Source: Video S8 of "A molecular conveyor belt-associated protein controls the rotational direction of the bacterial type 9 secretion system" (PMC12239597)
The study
The authors examine how GldJ, a protein associated with the cell-surface conveyor belt used in gliding, works with GldK, a ring protein of the type 9 secretion system. They use mutants, cell tracking, tethered cells and simulations.

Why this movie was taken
It belongs to a set comparing strains with different mutation combinations. All cells lack the last eight amino acids of GldJ (GldJ ΔC8) and carry ACP synthase G223V and putative LuxR N178K, plus one GldK point mutation. Strains appear to be shown one after another, named at top right: the first frame is GldK R73S, the last GldK N307S. The caption lists R73S twice; the middle strain is probably M77L, but this is unsure. Cells are in a tunnel slide on glass, imaged by phase contrast without fluorescent markers; the methods give 15 frames per second. The clock reads 0 s in the first frame and 25 s in the last, and may restart for each strain. Scale bar 5 µm.

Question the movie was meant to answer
How, if at all, do individual cells of each strain move on glass, and do the strains differ?

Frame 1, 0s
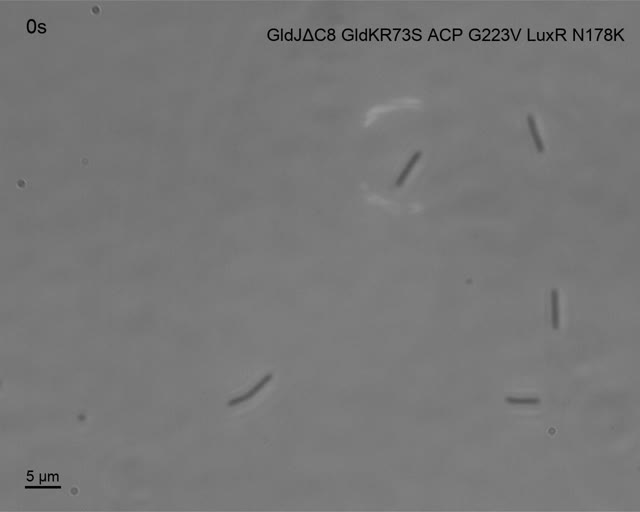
These rods are *Flavobacterium johnsoniae*, which has no flagella and normally glides with machinery in its envelope. In current models from other work, proton flow drives the GldL/GldM rotary motor of the type 9 secretion system, which also exports the adhesin SprB. GldK belongs to the ring on the periplasmic side of the outer membrane, and GldJ to the track that carries SprB around the cell. When moving SprB grips glass, the cell is pushed along its long axis.

Earlier work found that removing the last eight residues of GldJ leaves very little motility although secretion still works (PMC9127263). The movie therefore asks whether changes in GldK, here R73S, allow movement despite GldJ ΔC8, perhaps by altering how ring and track fit together. The ACP synthase and LuxR changes are shared by all strains, so they should not by themselves explain differences between them.

At 0 s, five separate R73S cells, about 5–7 µm long, lie sharply focused along their whole length, as expected for rods flat against the glass. They point in different directions and none touches another, so any movement can be assigned to individual cells. The longest is gently bent, possibly approaching division. One frame cannot distinguish gliding from passive attachment; this is only the starting position.

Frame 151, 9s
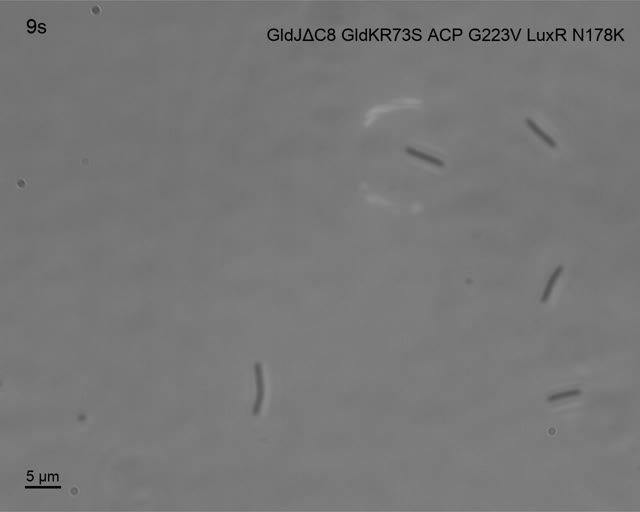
The R73S cells are moving actively, so at least some gliding drive reaches the glass despite GldJ ΔC8. The clearest glider is the cell lowest on the right flank of the group: after a slight initial backward step, it advances more than 6 µm along its long axis between 2 and 8 s, roughly 1 µm/s. The cell above it progresses nearly 4 µm, mostly lengthwise, while turning about 30° clockwise. The uppermost cell on that flank advances nearly 3 µm, swings, then retreats, ending near its start.

Turning dominates elsewhere: one cell swings about 80° clockwise, fastest in the first two seconds, while the long bent cell turns about 60° the other way with little net travel. Probably few SprB contacts grip off-centre or pull in opposing directions. The long cell briefly looks straight, perhaps rolling about its axis.

Simultaneous turns in opposite senses and travel in different directions argue against flow. Brownian motion could contribute to the smaller displacements, but hardly explains the steady glider.

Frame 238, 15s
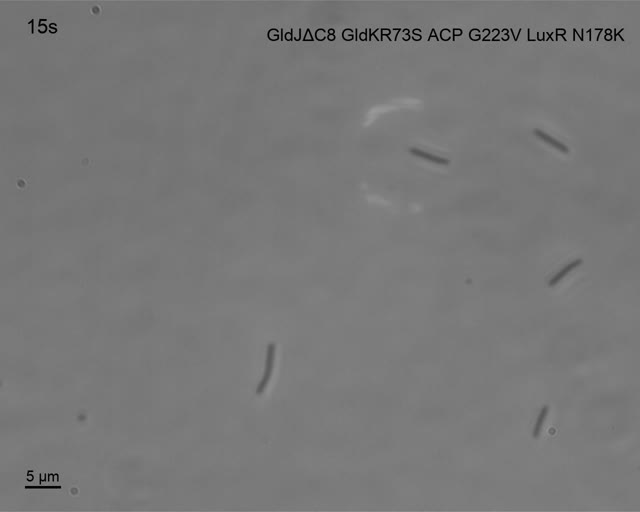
The R73S cells keep driving themselves, and they can now be seen to reverse. The long bent cell, which earlier mainly turned, first slides about 2 µm toward its lower pole, switches direction near 11 s, then runs almost 6 µm the other way along its axis by 14 s, about 1.8 µm/s, before starting back again. In models from other work, SprB moves both ways around a looped track, so a reversal may mean that adhesins travelling the opposite way now hold the glass; a switch in motor rotation is an alternative this movie cannot exclude.

The lowest glider also reverses: it runs back more than 5 µm with its former rear pole leading, turning about 55° counterclockwise, with a brief slip the other way near 12 s, so its thrust is intermittent. Its neighbour turns, stalls, then advances 2–3 µm. The uppermost flank cell creeps about 2 µm, and the remaining cell mostly wobbles in place, possibly pivoting on a few contacts. Unsynchronised stops and starts point to drive and grip set cell by cell.

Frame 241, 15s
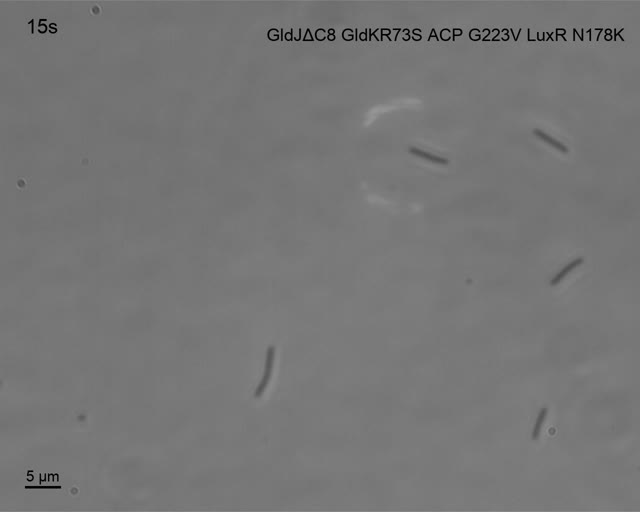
The R73S cells take only small steps because the interval lasts about 0.2 s, but the steps continue movements already under way. The long bent cell, which had just turned back from its run, shifts about 0.4 µm with its lower pole leading and keeps its curvature. The lowest glider shifts 0.2–0.3 µm toward its own lower pole, and its neighbour a similar distance toward its upper-right pole. The other two cells barely move.

These steps correspond to roughly 1–2 µm/s, close to the speeds of the longer runs, and they lie along each cell's axis in different directions, which fits thrust from SprB rather than flow. Over so short a time, loosely held rods could diffuse this far, so the steps add little evidence alone. The case for active gliding in this strain still rests on the longer directed runs seen earlier.

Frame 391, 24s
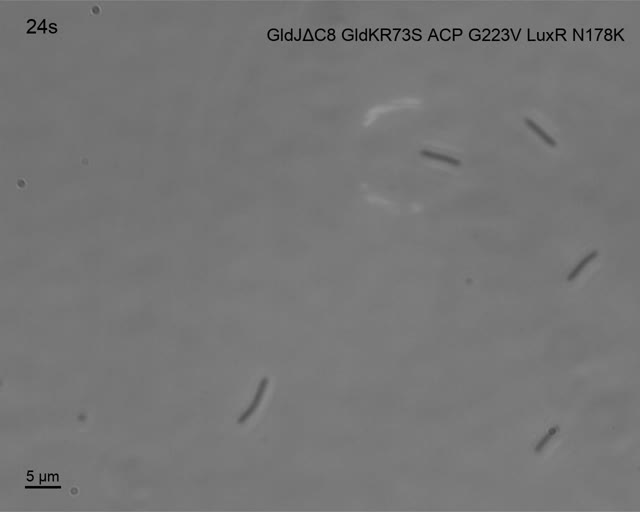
The R73S gliding machinery keeps producing thrust, but reversals and stalls consume much of the travel. The long bent cell slides about 4 µm toward its lower pole by 17 s, near 2 µm/s, backs up a similar distance by 20 s, then advances nearly 5 µm again by 24 s. These repeated lengthwise runs strengthen the case for active drive over diffusion. Probably, SprB populations moving opposite ways around the track alternately win the grip on glass.

The lowest cell backs up, then advances about 3.5 µm and swings roughly 25° counterclockwise, before turning almost 50° clockwise and moving partly back. Its neighbour makes one quick run of nearly 3 µm by 17 s, slips back about 1 µm, then mostly stalls, while the uppermost cell moves mainly near the end.

The cell that earlier mostly wobbled now creeps about 2.5 µm lengthwise after 18 s, then slips back slightly, so its machinery was probably poorly engaged rather than dead.

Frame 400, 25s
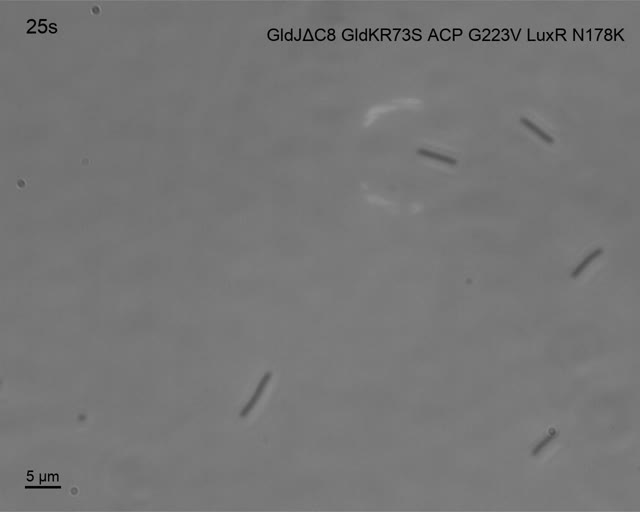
The long bent R73S cell has reversed again, sliding about 0.9 µm toward its upper pole in just over half a second after its previous run toward the lower one. At the end of the slide its bend flattens while its length hardly changes, which fits the rolling suggested earlier: a curved rod turning about its axis would look straighter edge-on. In other work, SprB follows a helical track and gliding cells rotate about their axis (PMC9870892), so its thrust can roll a cell as well as push it. Bending of the cell body is an alternative.

The lowest cell slips only about 0.3 µm toward its lower pole. Its neighbour advances about 0.7 µm toward the opposite pole, and the two upper cells shift about 0.5 µm. Their differing directions argue against flow, although diffusion could explain the smallest steps. All five R73S cells thus remain mobile, with little sustained progress.

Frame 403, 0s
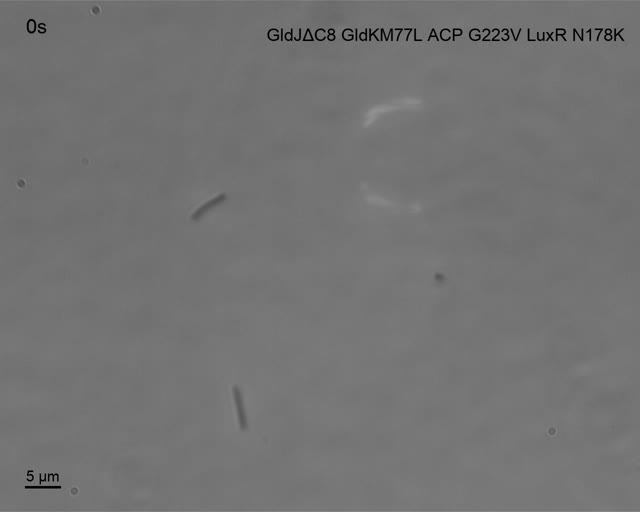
The movie now turns to a second strain, GldK M77L, and the clock restarts, so the vanished R73S cells did not glide away. The label settles the uncertain middle strain. Leucine for methionine is a mild swap, whereas R73S removes a positive charge. The two sites lie only four residues apart, so both changes might affect the same part of GldK, perhaps where ring and track meet.

Two separate M77L rods, about 5.5–6 µm long, lie flat on the glass, one slightly curved; neither can yet be called gliding. A compact dark body to their right could be a cell standing on one pole, or debris. With only two rods in the field, this strain starts with a far smaller sample than would be needed to compare it with R73S.

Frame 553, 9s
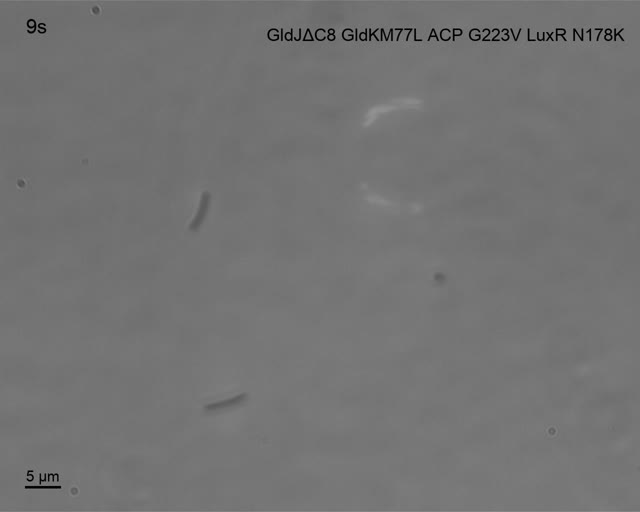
The M77L cells are moving, so this strain too probably delivers some gliding force to the glass despite GldJ ΔC8. The lower rod advances just over 3 µm along its axis within about two seconds, then swings close to 90° counterclockwise within about half a second. Its trailing pole stays near the same spot during the swing, so one end was probably held by adhesin while the rest pivoted. From 4 to 6.6 s it runs about 4 µm toward its right pole, roughly 1.6 µm/s, and slides back about 3 µm by 9 s, the lengthwise shuttling seen in R73S.

The curved upper rod rocks through 40–50° until 4 s, with only 1–2 µm of travel, and its bow changes sides several times during these swings. It then holds one bow until about 8 s, when the bow switches sides again within half a second. Rolling back and forth about the long axis fits well, as could happen if SprB pulls along a helical track, though diffusion of a loosely held cell could cause the rocking and perhaps the rolls.

Two cells are too few to rank M77L against R73S.

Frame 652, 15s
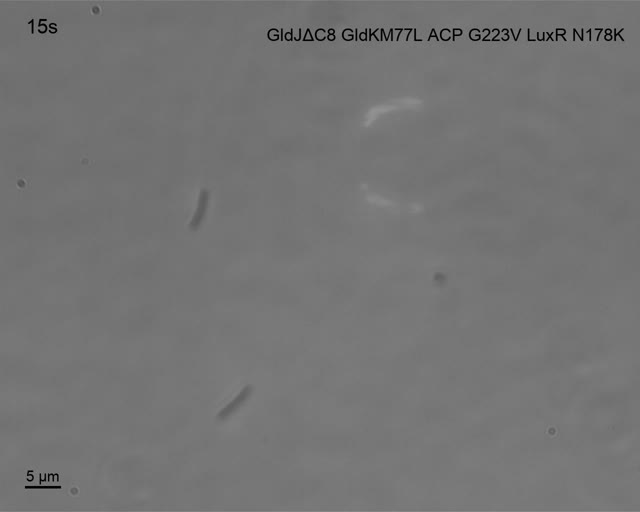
The M77L cells stay mobile but gain almost no ground, so their drive now looks poorly engaged or balanced by opposing pulls. The lower rod advances about 1.5 µm while turning about 18° counterclockwise by 11 s, then slides back a similar distance by 13 s. It then swings about 30° clockwise within half a second and returns within about another second. During that swing its right pole stays nearly fixed while the left pole sweeps about 2.5 µm, so one end was probably gripped by adhesin. Such a swing does not by itself show restored drive: in a companion movie, cells with the same ACP synthase and LuxR changes but no GldK change swing at least as fast in place. The rod finally advances about 1.5 µm, largely lengthwise.

The curved upper rod rocks within about 15° around one spot. Its bow flattens near 13 s and returns on the same side, which suggests rolling back and forth rather than steady rotation. This interval therefore adds little to the case for M77L gliding, which rests mainly on the earlier lengthwise runs.

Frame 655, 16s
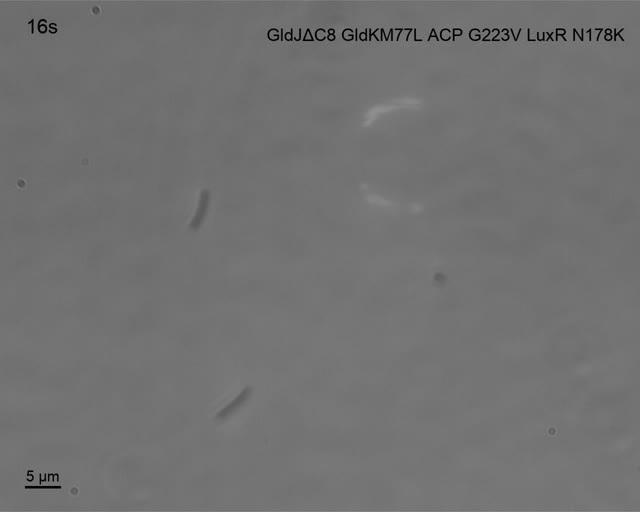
The M77L cells show almost no change because the interval lasts only about 0.2 s, so neither a pause nor continued movement can be read from it. The lower rod shifts about 0.2 µm, roughly lengthwise toward its lower-left pole, and the upper rod stays within about 0.1–0.2 µm of its place. Neither turns noticeably, and the upper rod keeps its bow on the same side, so there is no sign of rolling.

The lower rod's step opposes the advance it had just finished, so it may be the start of a reversal; at about 1 µm/s it would match a slow glide. It is equally within reach of diffusion or measurement error, so it adds nothing to the case for active drive. The M77L machinery cannot be called stopped on this evidence.

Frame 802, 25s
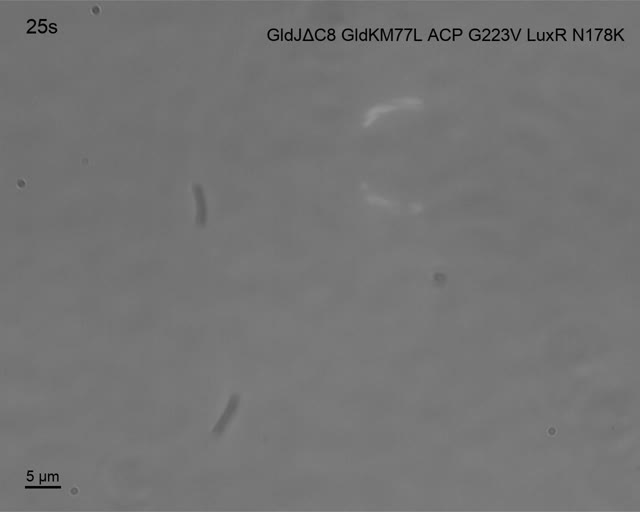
The lower M77L rod reverses, driving about 2.4 µm toward its lower-left pole by 17 s, roughly 1.8 µm/s. This mostly lengthwise run is larger than diffusion would usually give in that time, so it modestly strengthens the case for active thrust. The rod creeps about 1 µm further while turning counterclockwise, about 30° in all by 20 s. It then backs up roughly 1.5 µm and partly untwists by 22 s, and afterwards shifts little. As in R73S, opposing SprB pulls probably take turns.

The curved upper rod turns about 35° counterclockwise by 22 s, yet its centre stays within about 1 µm. It looks slightly straighter near 18–19 s, then bows to the same side, which could be a partial roll and return. A loosely held rod could diffuse through such angles, so this cell gives no evidence of gliding. It keeps turning after its neighbour has reversed, which argues against shared flow.

Over 25 s, M77L probably delivers thrust in one of the two cells but makes little sustained progress.

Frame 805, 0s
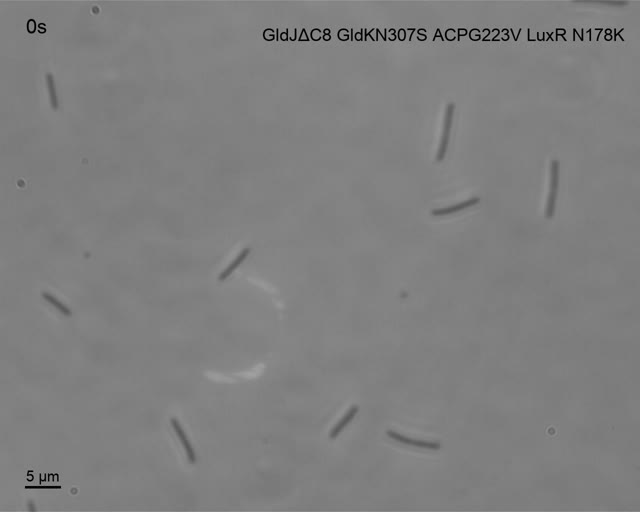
The movie now turns to the third strain, GldK N307S, and the clock restarts, so the M77L cells have been replaced by a different population. Residue 307 lies about 230 residues from R73 and M77, and serine for asparagine keeps a small polar side chain but loses its amide. If this change also restores movement, sites far apart in the GldK sequence can offset GldJ ΔC8. They might meet in the folded ring, or act by loosening GldK more generally; this movie cannot tell which.

Nine whole N307S rods, about 4.5–8 µm long, lie flat on the glass, with two more cut off by the field edges. More cells are settled here than in M77L, which could mean better adhesion but could equally reflect loading density or choice of field. The longer rods are gently curved, which may help reveal rolling. No rods touch, so each can be followed alone; gliding cannot yet be judged.

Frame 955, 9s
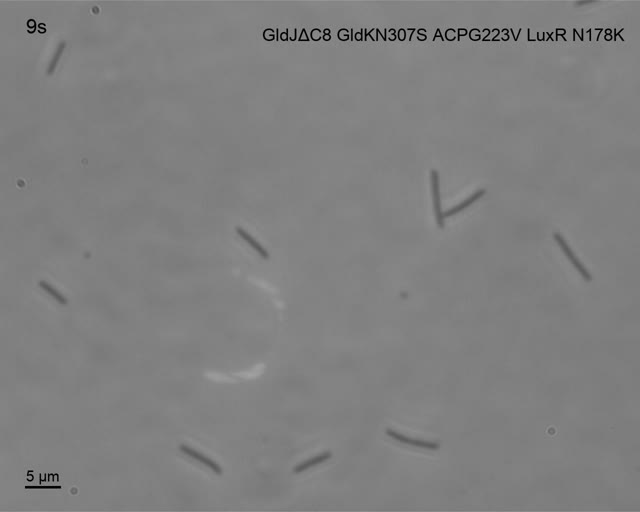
The N307S cells are gliding actively, so a change far from residues 73 and 77 in GldK also permits thrust despite GldJ ΔC8. The upper long rod travels about 9 µm toward its lower pole, slowing at 4–6 s before speeding up. The long rod on the right flank advances nearly 8 µm by 5 s, turns and nearly stalls, then runs again. The short lower rod first backs up about 1 µm, then covers about 8 µm after 2 s, and the upper-left rod moves about 5 µm. These runs go in different directions and exceed most seen in R73S or M77L, so SprB pulls may be better aligned here, though one field cannot rank the strains.

Reversals persist: the lower-left rod advances over 4 µm, backs up about 3 µm, then starts forward again, and the central rod swings about 75° between 4 and 6 s. The curved lower rod only shifts about 1 µm and returns. The upper glider now overlaps its neighbour's pole without obviously pushing it aside.

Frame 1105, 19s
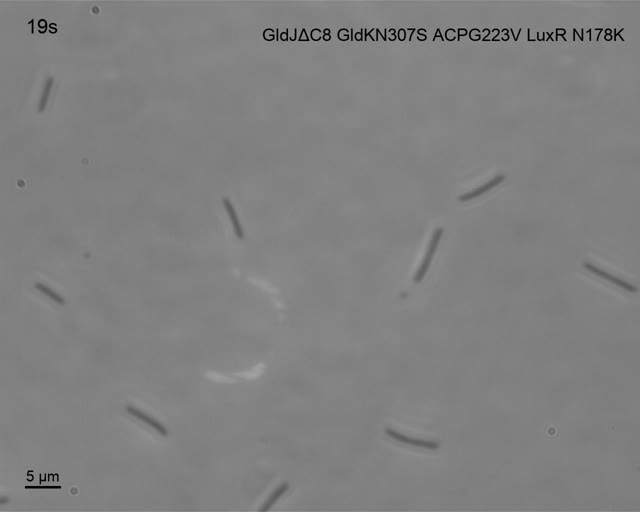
The N307S gliding machinery sustains long directed runs, the strongest sign of restored drive in this movie. The lower-left rod reverses near 10 s and drives about 9 µm toward its upper-left pole by 18 s, up to 1.8 µm/s. The short lower rod keeps going the same way for nearly 8 µm by 15 s, curving about 60° counterclockwise until it meets the field edge. The upper long rod slips back slightly, then glides about 8 µm toward its lower pole, turning about 30° clockwise. Its neighbour separates by 11 s, touches its upper pole again near 17 s as the long rod slides past, then runs about 2 µm the opposite way, so the two did not stick firmly, and shared flow is unlikely.

Thrust remains intermittent. The right-flank rod advances, backs up nearly 3 µm, then runs about 5 µm after 15 s, and the upper-left rod covers most of its 5 µm late on. Probably opposing SprB pulls still compete, but one direction wins for longer than in M77L.

The curved lower rod stays fixed, bow included, and the left rod only swings and returns. They may be gripped by balanced pulls or lack drive.

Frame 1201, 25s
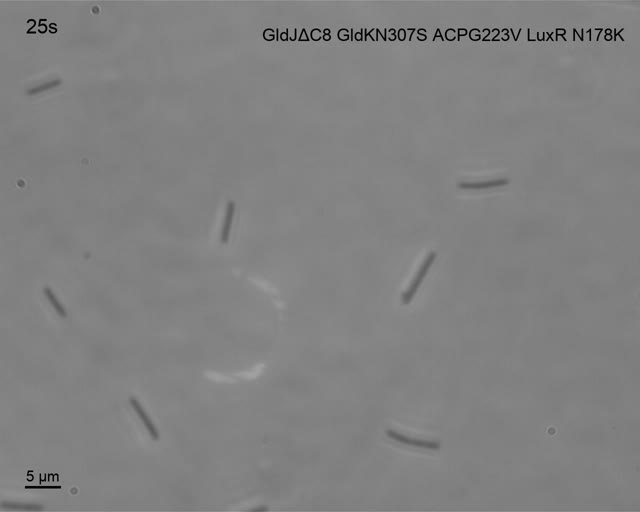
The N307S machinery keeps driving long runs to the end. The right-flank rod glides lengthwise out of view, covering about 3 µm by 22 s and then about 2.5 µm/s, the fastest run here, so thrust is strong when SprB pulls agree. The upper long rod adds 3.5 µm toward its lower pole. The lower-left rod reverses, sliding 5 µm back by 22 s, then regaining it all by 25 s. The short lower rod leaves across the lower edge at about 2 µm/s, and a tip, probably the same cell's, reappears there later.

Turning is abrupt: the upper-left rod swings about 60° within a second near 22 s, and the left rod about 30° over roughly the two seconds up to then. With the central rod, the lower-left rod and the upper neighbour, all net turns exceeding 20° are clockwise but mostly staggered, so flow is unlikely; a helical track might bias turning, but the sample is small. The curved lower rod stays fixed.

All three strains thus move despite GldJ ΔC8, N307S most persistently in these fields, though a real ranking needs many more cells.

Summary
*Flavobacterium johnsoniae* glides when surface adhesin, mainly SprB, is carried along a track and grips the glass. In current models from other work, the secretion system's proton-driven GldL/GldM motor powers this, GldJ belongs to the track and GldK to the adjoining ring. This movie shows only the resulting cell movement.

R73S cells (0–25 s) slid along their long axes, turned and reversed independently. The long bent cell ran almost 6 µm by 14 s, then shuttled 4–5 µm back and forth until 24 s. The two M77L rods mostly pivoted and rocked, although one advanced just over 3 µm within two seconds, ran about 4 µm between 4 and 7 s, and drove 2.4 µm near 17 s. N307S cells made the longest runs: the short lower rod covered about 8 µm before 9 s and nearly 8 µm more by 15 s, another ran about 9 µm from 10 to 18 s, and the right-flank rod left the field near the end.

Thrust was intermittent in all three strains. Opposing adhesin pulls probably produced many of the stalls and reversals.

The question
The movie answers this partly. R73S and N307S cells clearly glide despite GldJ ΔC8: lengthwise runs, independent directions and reversals (R73S 9–24 s; N307S 0–25 s) argue against flow or diffusion. M77L probably glides, from the runs of one rod before 9 s and at 16–17 s; the other moved no more than a loosely held cell might.

N307S looked most persistent, R73S moved with frequent reversals, and M77L gained least ground. These fields are too few to rank the strains. No control appears in this movie, but companion Video S7 shows the nearest one, GldJ ΔC8 with the same ACP synthase and LuxR changes and no GldK change. Most of those cells stayed put, and two swung in place, without a sustained lengthwise run in 26 s. That supports a role for the GldK changes, at least in R73S and N307S, and means that swinging alone is not evidence of restored gliding. Video S3, with the GldK changes but without the ACP synthase and LuxR changes, also shows runs in cells of each strain, so those two changes are not needed for movement. Whether they improve it cannot be judged from so few cells.

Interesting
1. One curved N307S rod made only a 1 µm excursion by 9 s, then stayed fixed to the end, bow included, while neighbours glided. It was probably held at several points, by balanced pulls or by adhesin without drive; I am sure it stayed put, not why. Labelling SprB, or tethering such cells, would show whether its machinery still runs.

2. Cells often retraced their runs: the lower-left N307S rod slid 5 µm back and regained it by 25 s. Adhesins moving opposite ways may take turns gripping; in wild-type cells single SprB foci move at about 1–2.4 µm/s and rarely turn round at mid-cell (PMC9870892), and the faster runs here have similar speeds. Motor reversal is an alternative, made more interesting by companion captions that describe one tethered wild-type cell as rotating counterclockwise and one GldJ ΔC8 cell as rotating clockwise. Confidence is moderate. Tracking labelled SprB during reversals, and rotation of tethered cells, could separate these.

3. Curved rods flattened, and one M77L bow switched sides several times in the first 3 s and again near 8 s, suggesting rolling, perhaps from helical thrust. Confidence is low to moderate, since diffusion or bending could contribute. A marker on one side of the cell would test it. The late clockwise turning in N307S is too short and small a sample to establish handedness.

